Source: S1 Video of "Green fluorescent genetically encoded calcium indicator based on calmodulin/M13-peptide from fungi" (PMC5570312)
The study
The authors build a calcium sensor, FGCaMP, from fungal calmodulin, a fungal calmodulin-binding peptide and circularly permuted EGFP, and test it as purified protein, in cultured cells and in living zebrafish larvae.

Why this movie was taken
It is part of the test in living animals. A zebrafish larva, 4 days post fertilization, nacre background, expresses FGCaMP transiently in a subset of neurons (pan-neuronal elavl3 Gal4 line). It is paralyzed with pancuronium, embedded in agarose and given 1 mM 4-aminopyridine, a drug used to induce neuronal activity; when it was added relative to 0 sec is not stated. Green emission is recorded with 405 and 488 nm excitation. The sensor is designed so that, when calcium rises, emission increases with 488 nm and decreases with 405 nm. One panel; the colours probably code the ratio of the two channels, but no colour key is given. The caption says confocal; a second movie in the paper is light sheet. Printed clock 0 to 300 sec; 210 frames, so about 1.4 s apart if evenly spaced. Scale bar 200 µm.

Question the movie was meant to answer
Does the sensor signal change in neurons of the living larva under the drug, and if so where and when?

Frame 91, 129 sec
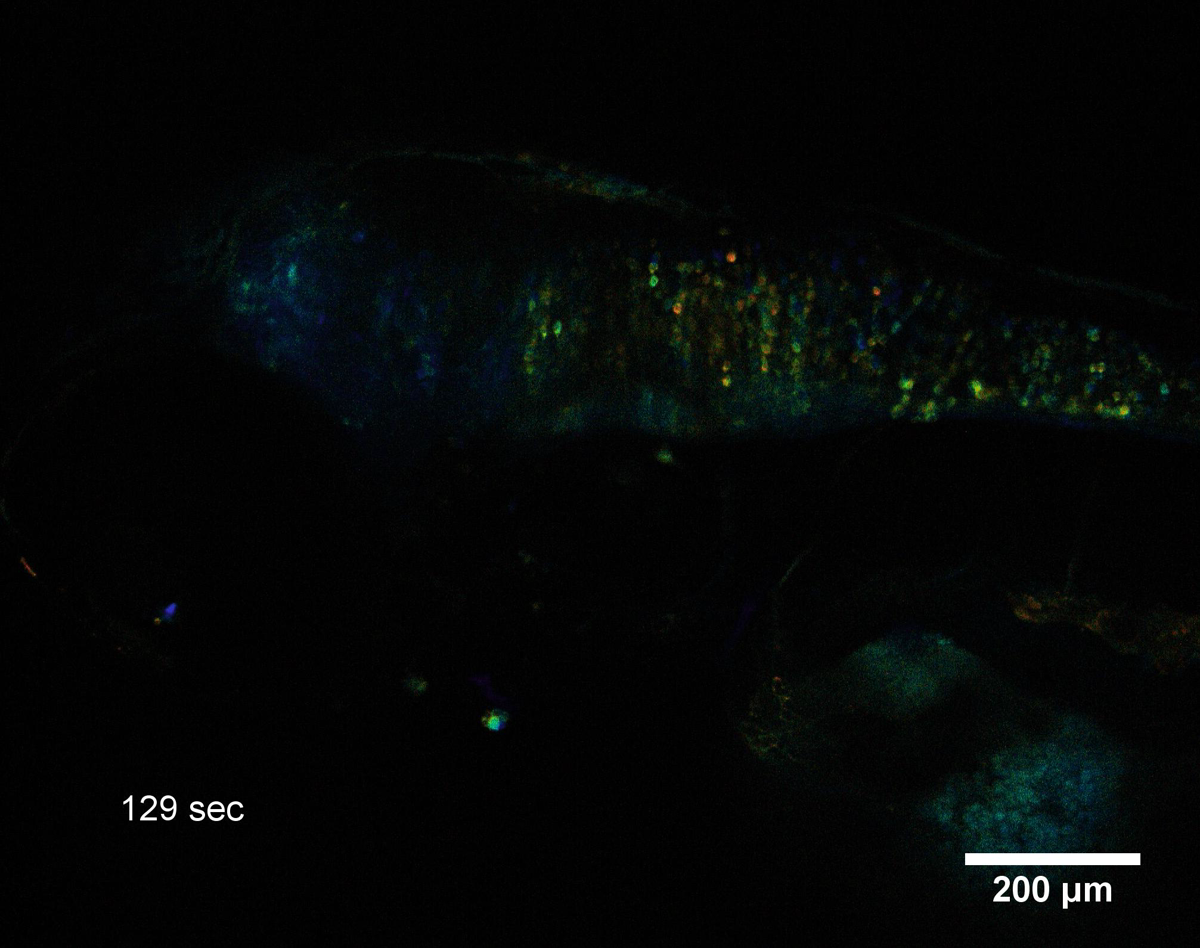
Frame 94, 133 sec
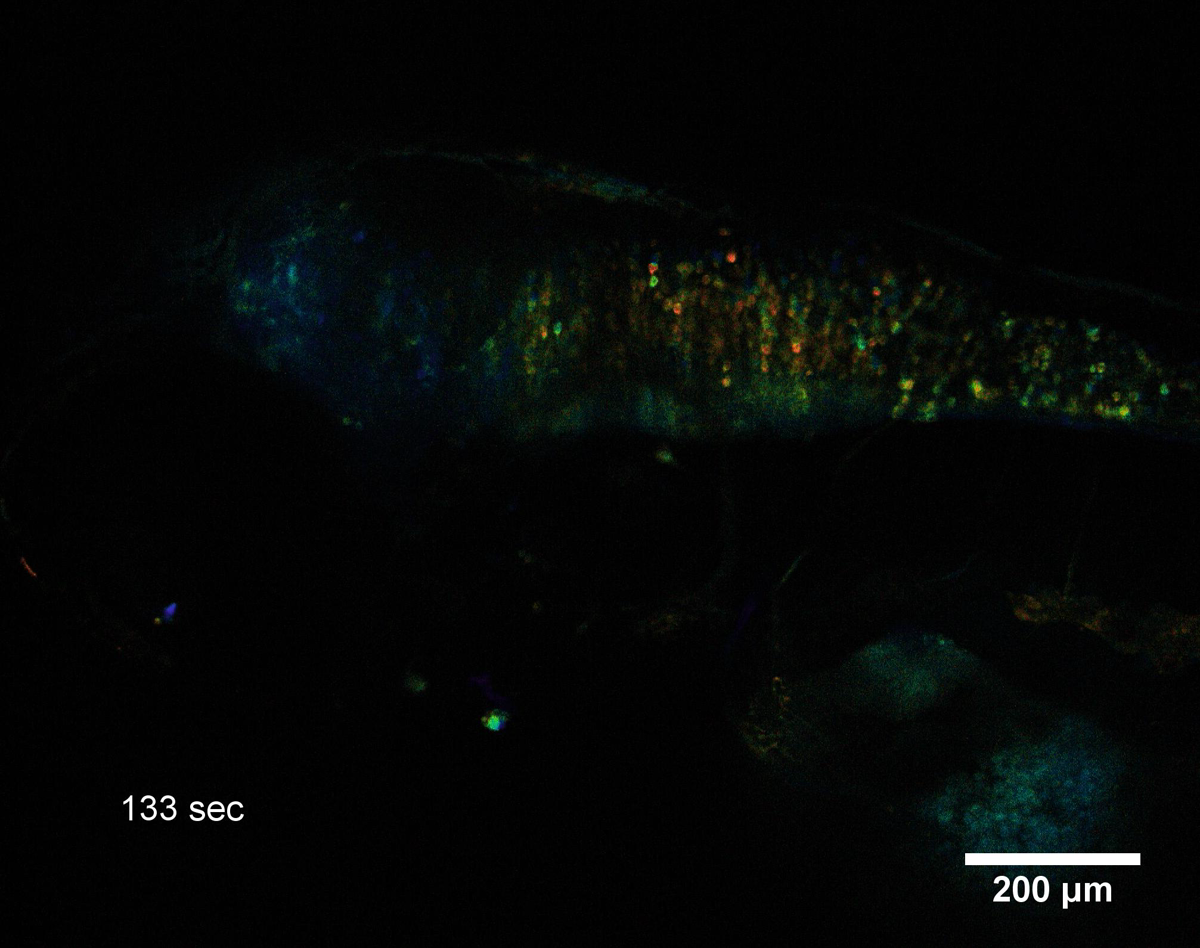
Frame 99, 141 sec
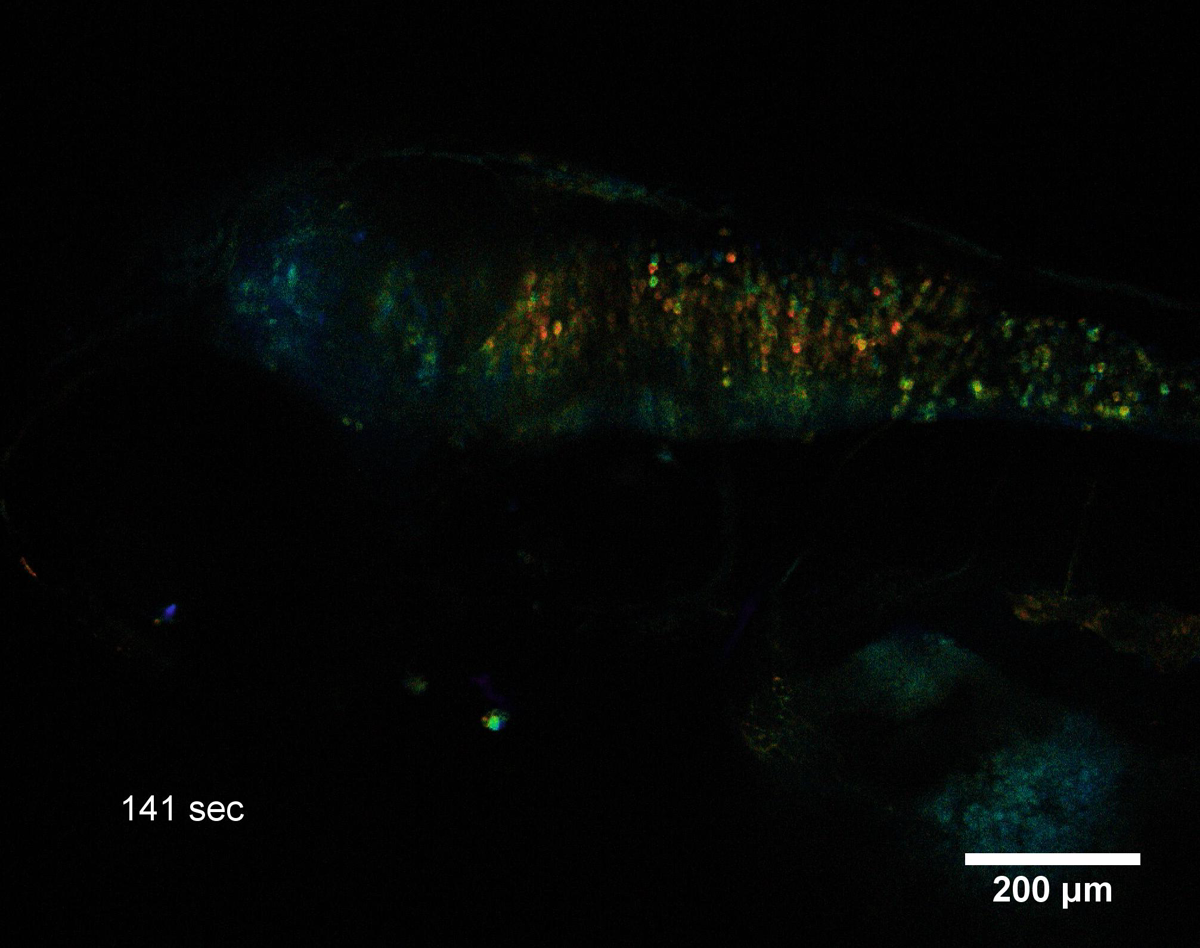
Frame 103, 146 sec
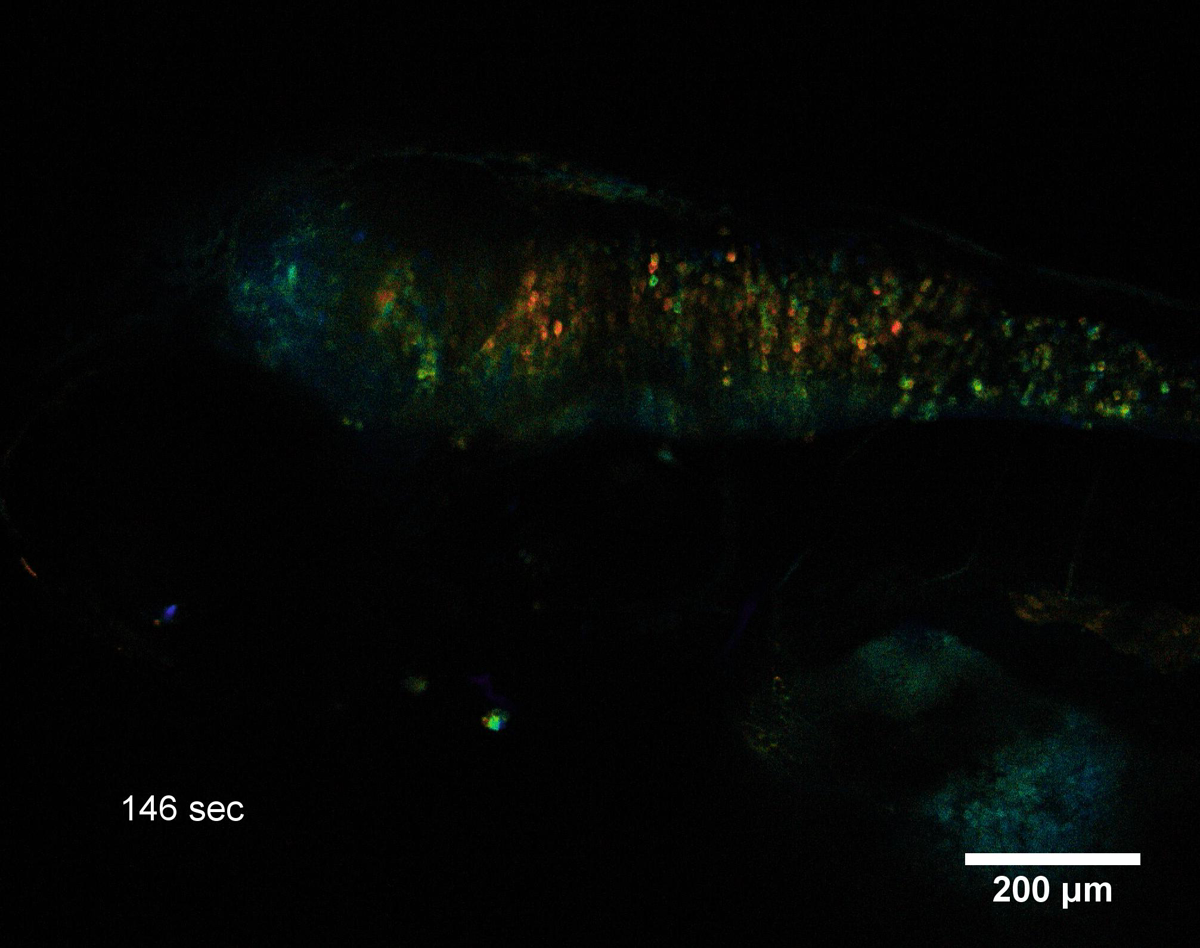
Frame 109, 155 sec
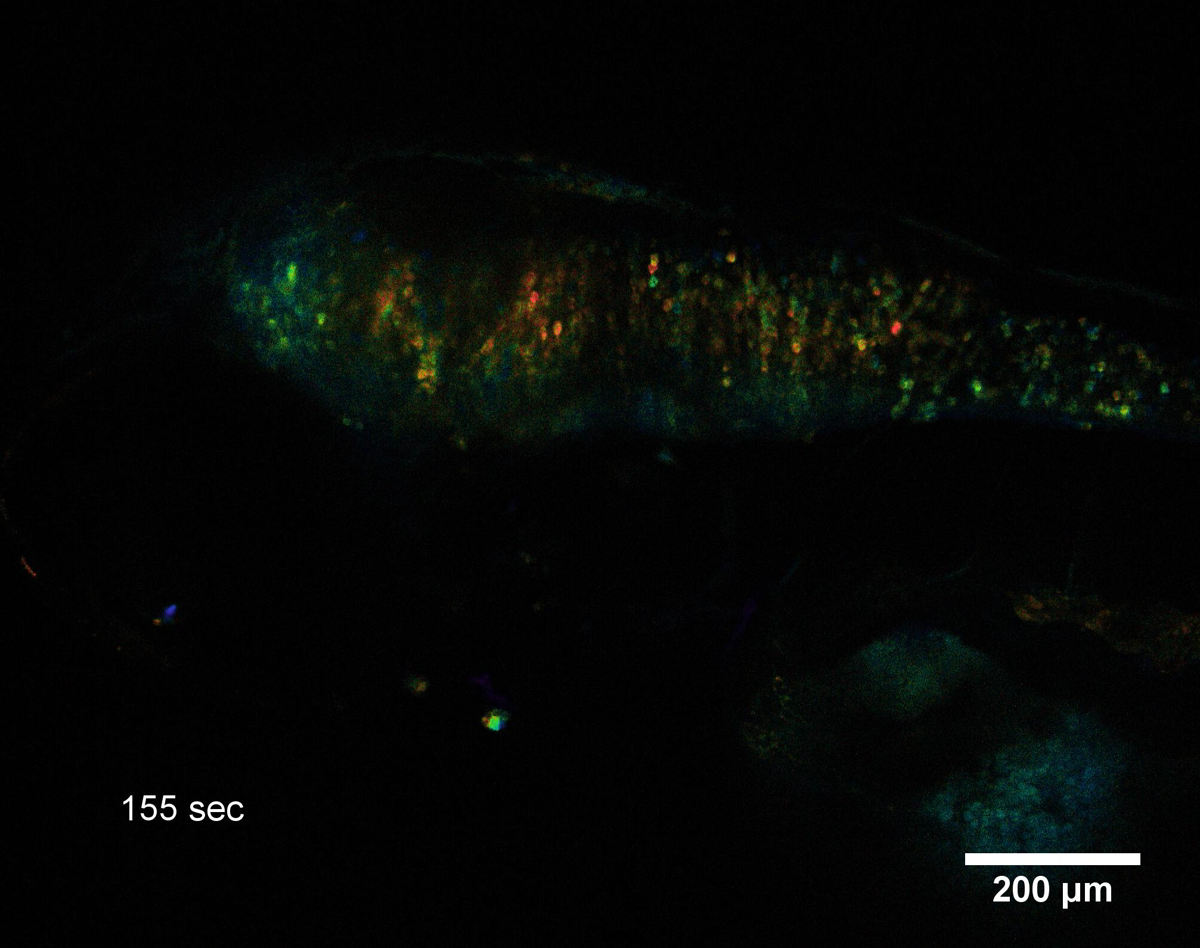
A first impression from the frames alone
One calcium event has two speeds: near-simultaneous into the cord, slow region-by-region wave toward the tectum. Seen: mid-hindbrain and cord cells shift together within about 3 s (126-129 sec). The rostral hindbrain then follows at about 131-140, the border at 141-146 and the probable tectum from about 149, roughly 16 µm/s forward. Known: axonal conduction is far faster, and spreading depolarization is slow. Inference: either the caudal circuit is tightly coupled while each forward circuit needs seconds of drive before inhibition fails, or a synaptic burst behind changes into a potassium- or glutamate-driven depolarization ahead. The background mentions neither a direction nor a wave. One fish and one event.

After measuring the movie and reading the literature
Slow calcium wave moves from hindbrain toward midbrain
In one drugged zebrafish larva, calcium rose in hindbrain and spinal cord cells within several seconds of each other and then spread forward toward the midbrain over about 25 seconds, at roughly one millimetre per minute; the cause of the spread was not tested.

What could not be tested comes first: there is no electrical or potassium recording, blocker, heartbeat reading, drug-free baseline or second fish with this view. The timing is seen; its cause is not.

In this larva calcium rises late toward the front. All 112 spots ahead of the rostral hindbrain boundary used here (x<540), and 139 of 161 ahead of x=680, rise after the hindbrain/cord median of 127.8 s; 119 of 161 lie within 5 s of one line, and shuffling positions never reproduces it. The average is 16.6 µm/s, 14-20 by other onset criteria including brightness. Skin, gut and yolk stay flat and drift is small.

Two parts of the first reading are weaker. The advance is uneven: clear local gradients exist in two of four rostral windows, about 9 and 23 µm/s, while the border and probable tectum show none. A line still fits the whole rostral half a little better than up to three steps, so smooth versus region-by-region spread is unsettled. Behind, bin medians agree within about 6 s, but only 38 of 142 spots fall in a 3 s window and 23 precede 120 s. No fast wave is resolved. Earlier caudal cells had higher resting ratios, which suggests local thresholds rather than tight coupling.

At about 1 mm/min, with one large event per region lasting minutes, the forward part resembles spreading depolarization (45%). The uneven, block-like timing keeps slow seizure recruitment close (33%), and a circulation-failure wave is possible (15%). The first reader's two mechanisms both survive, and the movie cannot choose between them.

The second movie cannot test the direction. It shows slow onset gradients near 34 and 39 µm/s in two phases running nearly opposite ways, the first poorly fitted, and recovers within a minute.

The source paper plots one cell's event (Fig 6F/G) and prints a frame with the front half way (Fig N); Fig O shows a frame of the other movie. No direction or speed appears in the text read.

The nearest known result is the hindbrain-to-midbrain-to-telencephalon calcium wave after cardiac arrest, 15 of 26 fish (PMC5583756). PTZ seizures run the other way, and a long 4-AP burst is mentioned without data (PMC6424556). What remains new is this direction and speed under 4-AP, in one event in one fish: a new case of a known kind.

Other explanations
1. Slow seizure recruitment, region after region, as inhibition fails: about 33% (raised). For: convulsant drug, graded precursors, blocks without an internal front at x 220-340 and 340-440. Against: smooth single rise with no bursts, though 1.4 s sampling could hide them; 1-, 2- and 3-step models fit slightly to clearly worse than a line over the whole rostral half (BIC 774, 730, 715 vs 706).
2. Hypoxic or terminal wave from failing circulation, alone or as trigger of the best explanation: about 15%. For: same direction as after cardiac arrest. Against: partial recovery; published latency about 1800 s; larvae oxygenated largely by diffusion. Heartbeat not measurable.
3. Unequal drug arrival or regional thresholds without spread: about 6%. For: addition time unknown, caudal ramps start first, resting ratio also correlates with onset rostrally (rho -0.35). Against: position dominates after correcting for it.
4. Artefact: about 1%. Against: static non-neural tissue, small drift, brightness and ratio agree.

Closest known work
Nearest, opened: PMC5583756. Calcium wave hindbrain, then midbrain, then telencephalon in larval zebrafish after mechanical cardiac arrest, 15 of 26 fish, blocked by midazolam or ketamine. Same: direction, regions, sustained calcium. Differs: arrest with about 30 min latency, 7 dpf, no cord, no speed in the passages read. Left as new: a forward delay under 4-AP, its average speed, and the near-simultaneous hindbrain/cord behind it, in one fish.
PMC11790490, opened: slow tectal calcium waves after electrical stunning; cites heat-linked spreading depolarization in larvae. No regional map.
PMC6424556, opened: PTZ seizures spread anterior to posterior (30 events, 7 fish); 4-AP gives brief cerebellar/hindbrain transients and an unshown 'fatal long-lasting burst', which may be this kind of event.
PMC5529444, opened: 4-AP regional profiles; says its method does not show initiators or propagation; cites CaMPARI labelling in hindbrain and cord.
PMC5465210 and PMC9139036, opened: PTZ; no such wave in the passages read.
PMC9035526, not opened: seizure-linked brainstem spreading depolarization in mice.

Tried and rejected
Results against my first reading: the claim that the advance is continuous is withdrawn, because 2 of 4 rostral windows show no internal gradient; continuous versus region-by-region is unsettled. S2 phases run in nearly opposite directions. Caudal '3 s' synchrony fails on cell counts, 38 of 142. A second, fast caudal wave was not resolved in any of 3 windows, with unstable 53-127 µm/s estimates in broader fits. Resting ratio explains part of the order in both halves. Also tried: drift, saturation, repeated frames (none found); heartbeat from flicker (uninformative); three misplaced single-cell ROIs in a check, replaced in a check. 59 of 362 spots were excluded for weak or undefined rise. Heat-depolarization and seizure-initiation papers were not found.

